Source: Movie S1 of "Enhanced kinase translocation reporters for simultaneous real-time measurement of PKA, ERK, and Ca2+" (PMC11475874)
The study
The authors build fluorescent reporters of kinase activity, varying their size and the strength of their nuclear localization signal, and test them in live cultured cells with drugs that activate or inhibit the kinases.

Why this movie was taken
It belongs to the tests of how one PKA reporter behaves over time. HEK293 cells stably express ePKA-KTR1.2 fused to a red fluorescent protein (tdTomato in the text, tdCherry in the figure legend). The reporter is designed so that its distribution between nucleus and cytoplasm depends on PKA phosphorylation: the readout is where the red signal lies, not its total brightness. The cells also carry a blue ER marker, not seen in the frames shown. Forskolin (Fsk, 3 µM), which activates adenylate cyclase and so PKA, is added at 3 min; the PKA inhibitor H89 (50 µM) is added at 23 min. Single red panel, widefield, 20× objective, 37 °C; one frame per minute, printed clock 00:00:00 to 00:59:00 (h:min:s). The last frame is labelled "Fsk+H89". No scale bar is visible in the frames shown.

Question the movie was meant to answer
Does the distribution of the reporter between nucleus and cytoplasm change during the drug treatments, and if so when, how fast and in which cells?

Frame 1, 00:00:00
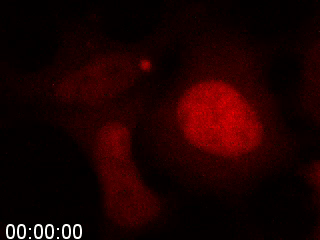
These HEK293 cells hold their reporter mostly in the nucleus, the state expected when PKA activity is low, before any drug. ePKA-KTR1.2 carries a PKA-phosphorylatable sensor with a nuclear localization signal. In KTRs generally, the unphosphorylated form is imported efficiently, while phosphorylation weakens import and favours export; phosphatases reverse this. The tandem fluorescent protein probably makes the reporter too large to diffuse freely through nuclear pores, so its location should reflect the balance of active transport.

Forskolin will drive adenylate cyclase to make cAMP, which frees PKA's catalytic subunits from their regulatory subunits; phosphorylated reporter should then leave the nucleus over minutes. H89 blocks the catalytic subunit, testing whether phosphatases and import can return it.

The brightest cell is the clearest case: its oval nucleus holds about 3-5 times the signal of its cytoplasm. Its neighbours express less but are enriched too. One has a dim, elongated nucleus that is still about twice as bright as its cytoplasm, so its baseline can be judged. A bent, elongated body beside it is probably a misshapen nucleus or two abutting nuclei, with little cytoplasm to compare. The small compact spot is possibly aggregated reporter or debris. A single frame cannot separate low PKA activity from strong import alone; the drug responses must do that.

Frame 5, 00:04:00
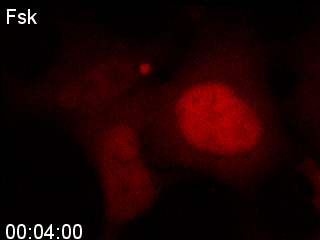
Up to about 3 min the cells keep the reporter distributed as before, so import dominates stably at rest. One minute after forskolin, the first sign of export is visible but small. The brightest nucleus has lost roughly 8% of its signal while its surrounding cytoplasm is slightly brighter, and the elongated nucleus beside it has lost about 14%, though it is still about twice as bright as its cytoplasm. Opposite changes in the two compartments of the brightest cell argue against bleaching alone, and the compact spot is unchanged, so a focus shift is unlikely; one frame is still thin evidence.

A lag is expected: cAMP must rise, PKA catalytic subunits must be freed, and enough reporter must be phosphorylated before transport shifts the pool. The large nuclear store in the brightest cell probably makes its early loss hard to see.

The bent body has become a rounded upper part and a broader lower part divided by a notch, favouring two nuclei or a lobed one. The bright cell's lower margin also draws in, starting around drug addition, so forskolin need not be the cause.

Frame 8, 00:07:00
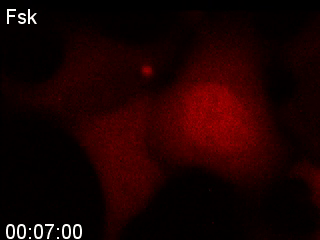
PKA activity is now shifting the transport balance: the cells are moving reporter from nucleus to cytoplasm, clearly within 2–4 min of forskolin. This confirms the tentative export at 4 min.

The cells respond at different rates. The elongated nucleus keeps only a weak excess at 5 min, has nearly merged with its cytoplasm by 6 min and now looks slightly darker than it, suggesting exclusion; it has already lost about half its signal. In the notched cell, the nuclear outline fades at 5-6 min and is lost by 7 min as reporter spreads through the angular cell body. The brightest nucleus dims steadily, by about a fifth so far, and stays above its cytoplasm, which brightens out toward the cell margins. Its larger pool may take longer to phosphorylate and export, though cAMP response could also differ between cells.

The field's total signal has hardly fallen, so reporter is being moved and not lost; bleaching cannot explain cytoplasm filling across whole cells. The compact spot persists throughout, so it is not part of the shuttling pool, consistent with an aggregate or debris.

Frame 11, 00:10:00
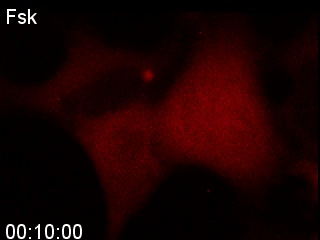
PKA signalling has now removed most of the nuclear bias even in the brightest cell. Its nucleus dims and loses its edge by 8 min, is only a faint rise by 9 min, and by 10 min, 7 min after forskolin, blends into a cytoplasm that has brightened out to the cell margins. This is redistribution rather than simple loss. In widefield, cytoplasm above and below the nucleus adds signal, so the true nuclear level may already be lower than the cytoplasmic one.

The neighbour with the elongated nucleus has gone further: its nucleus becomes a distinct dark oval within brighter cytoplasm, confirming the exclusion suspected at 7 min. Passive leakage would only even out the compartments, so active export probably outpaces import there. The angular cell stays nearly uniform, with at most a faint darker patch where its nucleus may lie.

The brightest cell's lag fits a larger pool needing phosphorylation, but differing cAMP responses remain possible.

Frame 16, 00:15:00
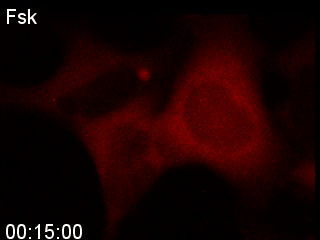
PKA signalling has now carried the brightest cell past an even distribution into nuclear exclusion, the reverse of its resting state. A faint nuclear outline appears by 11-12 min, is clear by 13 min, and by 15 min, 12 min after forskolin, the nucleus is a dimmer oval inside a brighter cytoplasmic rim. As in the elongated nucleus earlier, passive mixing could not produce this, so export probably exceeds import until a new balance is reached. Better focus may sharpen the edge but cannot by itself reverse the contrast.

The angular cell gets there slightly sooner: its faint patch becomes a recognizable dark nuclear area by about 11 min, mainly in the upper part. The lower part also keeps losing signal, as a second nucleus or lower lobe would, but no edge is resolved there. The elongated nucleus stays at a bit under half its cytoplasm's level from about 10-11 min, consistent with sustained PKA activity there. A thin brighter band crosses one end of it, so it is probably lobed or folded.

All three cells thus respond in the same direction but minutes apart. The brightest nucleus retains appreciable signal, probably some unexported reporter plus out-of-focus cytoplasm, and is now visibly indented on one side and smaller than at rest.

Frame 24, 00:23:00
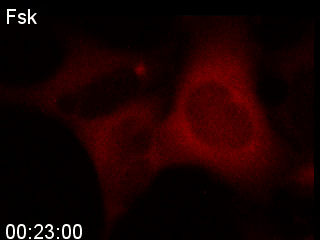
PKA signalling holds the cells near a new steady state, with reporter kept out of the nucleus and no sign of recovery before H89. In the brightest cell exclusion deepens modestly: the nucleus darkens against its cytoplasm until about 18–19 min, then changes little through 23 min. Most redistribution therefore took about 15 min after forskolin, with the fast phase in the first 7–10.

Reporter molecules probably continue to cycle across the pores during this plateau, with PKA phosphorylation offsetting phosphatases. Forskolin acts directly on adenylate cyclase, so sustained cAMP synthesis probably outweighs phosphodiesterase breakdown, though cAMP is not measured here.

The elongated nucleus stays strongly excluded. The angular cell shows one rounded dark nucleus in its upper part; the region below it has also fallen to about half its resting signal while the flanking cytoplasm holds, which favours a second nucleus or lobe lying slightly out of focus. The dark interior of the brightest cell shows its nucleus well: indented on one side and about a quarter smaller in outline than at rest, so nuclear shape changed during forskolin. The slow dimming of the compact spot points to gradual focus drift, but the nuclear–cytoplasmic contrast persists.

H89 is due at this minute and has no visible effect yet, so this frame is the baseline for reversal.

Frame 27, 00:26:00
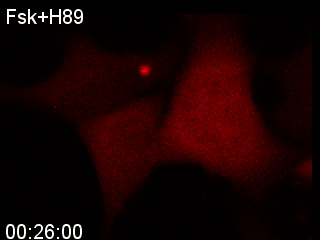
PKA inhibition is now reversing the export: with forskolin still present, reporter flows back into the nucleus of all three cells within 1-3 min of H89. In the brightest cell the nucleus fills and its perinuclear rim fades by 24 min, the outline is barely traceable at 25 min, and the cell is almost uniform by 26 min. The elongated and angular cells lose their dark nuclei over the same minutes, more in step than they were after forskolin; only a slight darkness lingers in the elongated nucleus.

With the catalytic subunit blocked, phosphatases already active in the cell probably strip the reporter quickly, letting import regain ground. This speed supports the idea that the plateau was a continuing balance of phosphorylation and dephosphorylation.

The compact spot abruptly doubles in brightness at 24 min, so the focal plane jumped as H89 went in, and the 24 min change alone is ambiguous. The nuclei go on filling at 25 and 26 min while their cytoplasm falls, which favours real re-entry. Even distribution alone does not yet prove active import; nuclear accumulation above cytoplasm would.

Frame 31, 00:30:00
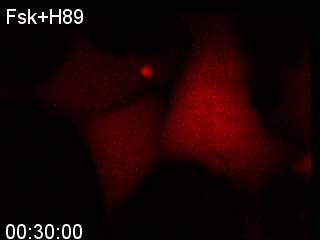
PKA inhibition has now tipped the cells' transport balance past even, so that reporter begins to build up in the nucleus. The brightest cell stays nearly uniform through 27 min. A broad central brightening emerges around 28 min and is clearer at 29-30 min, 6-7 min after H89, while the cytoplasm toward its upper extension and lower margins dims. Opposite changes in the two regions suggest net import, probably of dephosphorylated reporter whose NLS works again; leakage alone would have stopped at even. This is the first sign of the accumulation the 26 min note asked for.

The evidence is not yet decisive, because the nucleus has no sharp edge. The cell's thicker centre adds widefield signal, and slight rounding or defocus could mimic part of the rise.

The elongated and angular cells move the same way but are too dim for it to stand out. Their nuclear regions pass the cytoplasmic level at about 26-28 min and reach roughly 1.3-1.4 times that level by 30 min, while their cytoplasm falls. They show no nuclear outline yet, so this small excess is as provisional as the one in the brightest cell.

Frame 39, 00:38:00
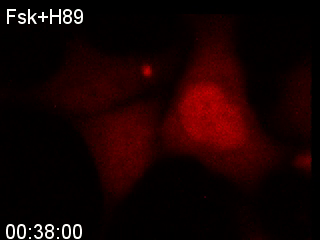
Active import has now clearly won in all three cells, where PKA inhibition lets reporter refill the nucleus above the cytoplasmic level. In the brightest cell the broad central rise at 30 min takes on a nuclear outline by 31-33 min, and contrast builds through 37-38 min, 14-15 min after H89, as the cytoplasm dims. That boundary and opposite change settle the 30 min doubt: cell thickness or leakage would not produce it.

The dimmer neighbours do the same on nearly the same schedule. The elongated nucleus reappears as a bright oval with darker patches, probably nucleoli, from about 32-34 min. By 38 min it holds nearly twice its cytoplasm's signal, most of its resting enrichment. The angular cell's centre also reaches nearly twice its cytoplasm, with a blurrier edge.

Exclusion vanished within about 3 min, but accumulation builds over many more, probably because import must draw down a large cytoplasmic pool while residual phosphorylation fades. Forskolin is still present, so the block probably acts downstream of cAMP, although H89 also inhibits other kinases in cells (PMC6391403).

The brightest nucleus has an oval upper part and a smaller lower lobe separated by a faint seam. This continues the indentation already seen during forskolin, so a lobed or folded nucleus is likelier than one newly deformed by H89.

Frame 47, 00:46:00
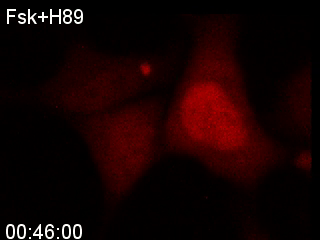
With PKA inhibited, the cells settle into a new steady state in which import keeps the reporter concentrated in the nucleus. The brightest nucleus stays clearly above its cytoplasm from 38 to 46 min, 15-23 min after H89, with the contrast levelling off around 40 min. The elongated nucleus holds at about twice its cytoplasm, and the angular cell gains slightly to a similar level. Signal dims slowly in nucleus and cytoplasm alike, which suggests bleaching and not renewed export, since export would raise the cytoplasm.

The brightest cell's cytoplasm still holds appreciable reporter, whereas it was faint before forskolin, and its nuclear enrichment is only about half to three-quarters of the resting value. The elongated cell is nearer to its resting enrichment. Recovery therefore looks incomplete mainly in the highest-expressing cell, although focus and cell shape have changed since the start. Residual PKA activity against persistently high cAMP could keep some reporter phosphorylated: for a related PKA reporter, H89 added while forskolin and IBMX remained gave incomplete inhibition (PMC7283302). Slow import is less likely now that the ratio has levelled off.

The seam and lower lobe persist, supporting real nuclear structure, though lobed and overlapping nuclei remain indistinguishable.

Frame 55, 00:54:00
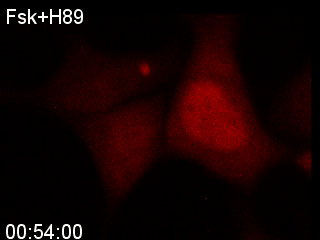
The cells hold their inhibited state: 31 min after H89, with forskolin still present, import continues to keep reporter above the cytoplasmic level in all three nuclei. No second wave of export appears, so H89's block shows no clear escape over the interval.

The brightest nucleus loses about a tenth of its signal from 46 to 54 min while its cytoplasm falls less, so the contrast weakens slightly. The compact spot, which does not shuttle, fades over the same period, so bleaching explains at least part of this. A slow return of PKA activity could also release some reporter, but the cytoplasm shows no clear gain.

The elongated nucleus and its cytoplasm dim together, keeping a ratio of about two, and the angular cell keeps its bright centre above dimmer margins. A general loss of PKA inhibition would be expected to lower enrichment in these cells too, and it does not. Their low expression makes the enrichment inconspicuous, but does not remove it.

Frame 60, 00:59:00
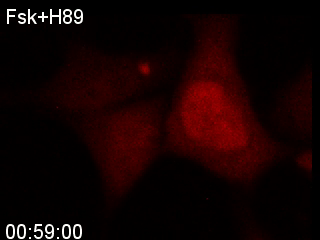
The cells keep their import-dominated state to the end, 36 min after H89, with forskolin still present. The brightest nucleus stays about twice as bright as the cytoplasm just around it. Its enrichment has slipped by roughly a tenth since about 40 min. Bleaching dims the whole field by a similar amount, but should not by itself change the ratio, so a slight leak of reporter, cell-shape change or focus could contribute. The seam between the oval upper part and lower lobe remains, supporting a folded or lobed nucleus, or two overlapping ones.

The elongated nucleus is still about twice as bright as its cytoplasm, close to its resting enrichment, and the angular cell keeps a similar excess with a soft edge. Neither follows the small decline in the brightest cell, so there is no sign of a shared return of PKA activity.

Across the movie, all three cells exported reporter within minutes of forskolin, lost exclusion within 3-5 min of H89, and rebuilt nuclear enrichment by about 38 min. The brightest cell recovered least completely: its cytoplasm remains fuller than at rest, probably because some reporter is still phosphorylated. The reversal fits PKA control, although H89's off-target effects are not excluded here.

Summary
PKA activity sets where these HEK293 cells hold ePKA-KTR1.2 by shifting the balance of nuclear import and export. In KTRs generally, phosphorylation weakens import and favours export, and phosphatases reverse this. At rest, import dominates: the brightest nucleus holds about 3-5 times its cytoplasm's signal, the dim elongated nucleus about twice. After forskolin at 3 min, which should raise cAMP and free PKA, export is suggested at 4 min and clear by 5–7 min. The elongated nucleus is excluded by 7–8 min, the angular cell's by about 11 min. The brightest cell evens out at 10 min and is excluded by 13–15 min, then plateaus from about 18 to 23 min. H89 at 23 min largely ends exclusion in all three cells by 26 min, probably because phosphatases act unopposed. All three then pass even and rebuild nuclear enrichment: weak at 28–30 min, with outlines from about 31–34 min, near-steady by 38–40 min and kept to 59 min.

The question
Yes. Three well-visible cells shift reporter outward within 2–4 min of forskolin (compare 0, 7, 10 and 15 min), lose nuclear exclusion within 3-5 min of H89 (23 versus 26 min) and re-accumulate it (38 and 59 min). The neighbours' return is inconspicuous because they are dim, but the elongated nucleus ends at about twice its cytoplasm, near its resting value. The brightest cell responds most visibly yet recovers only about half to two-thirds of its resting enrichment. Opposite changes in nucleus and cytoplasm, with little change in total signal during the fast export, rule out bleaching as the main cause. A focus jump at 24 min makes that one frame ambiguous, not the later trend. Specificity is not tested within this movie. In companion movies of the study, a second reporter in the same field stayed nuclear under forskolin alone while the PKA reporter left, so forskolin does not simply disrupt nuclear import. Three cells cannot establish typical rates.

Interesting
1. The cells respond minutes apart to forskolin but nearly together to H89: half of the nuclear change takes about 3 to 5 min after forskolin and 3 to 4 min after H89. Reporter load, or cAMP and PKA levels, may set export timing, while dephosphorylation is more uniform. The spread in exclusion onset is fairly sure, its cause unknown. Test: correlate kinetics with expression in many cells carrying a cAMP sensor.

2. The brightest cell ends with fuller cytoplasm than at rest, while its dimmer neighbour nearly recovers. PKA inhibition may be incomplete against sustained cAMP, as reported for a related reporter when forskolin and IBMX were left in (PMC7283302), or a large reporter pool may strain import or phosphatases. The incomplete return is fairly sure in this cell, the explanation a guess, and altered focus or cell shape could exaggerate it. Test: wash out forskolin, titrate H89, use PKI, include a phospho-dead reporter, and compare cells across expression levels.

3. The brightest nucleus shrinks in outline by about a quarter and becomes indented during forskolin, before H89; the later seam and lobe continue that shape. cAMP may lower cytoskeletal tension on the nucleus and let the cell round up. H89's known inhibition of ROCK (PMC6391403) cannot explain a change that began earlier. The shape change is fairly sure, a drug effect uncertain because margin movement began around drug addition. Test: confocal imaging with DNA and lamina markers, vehicle controls and each drug alone.

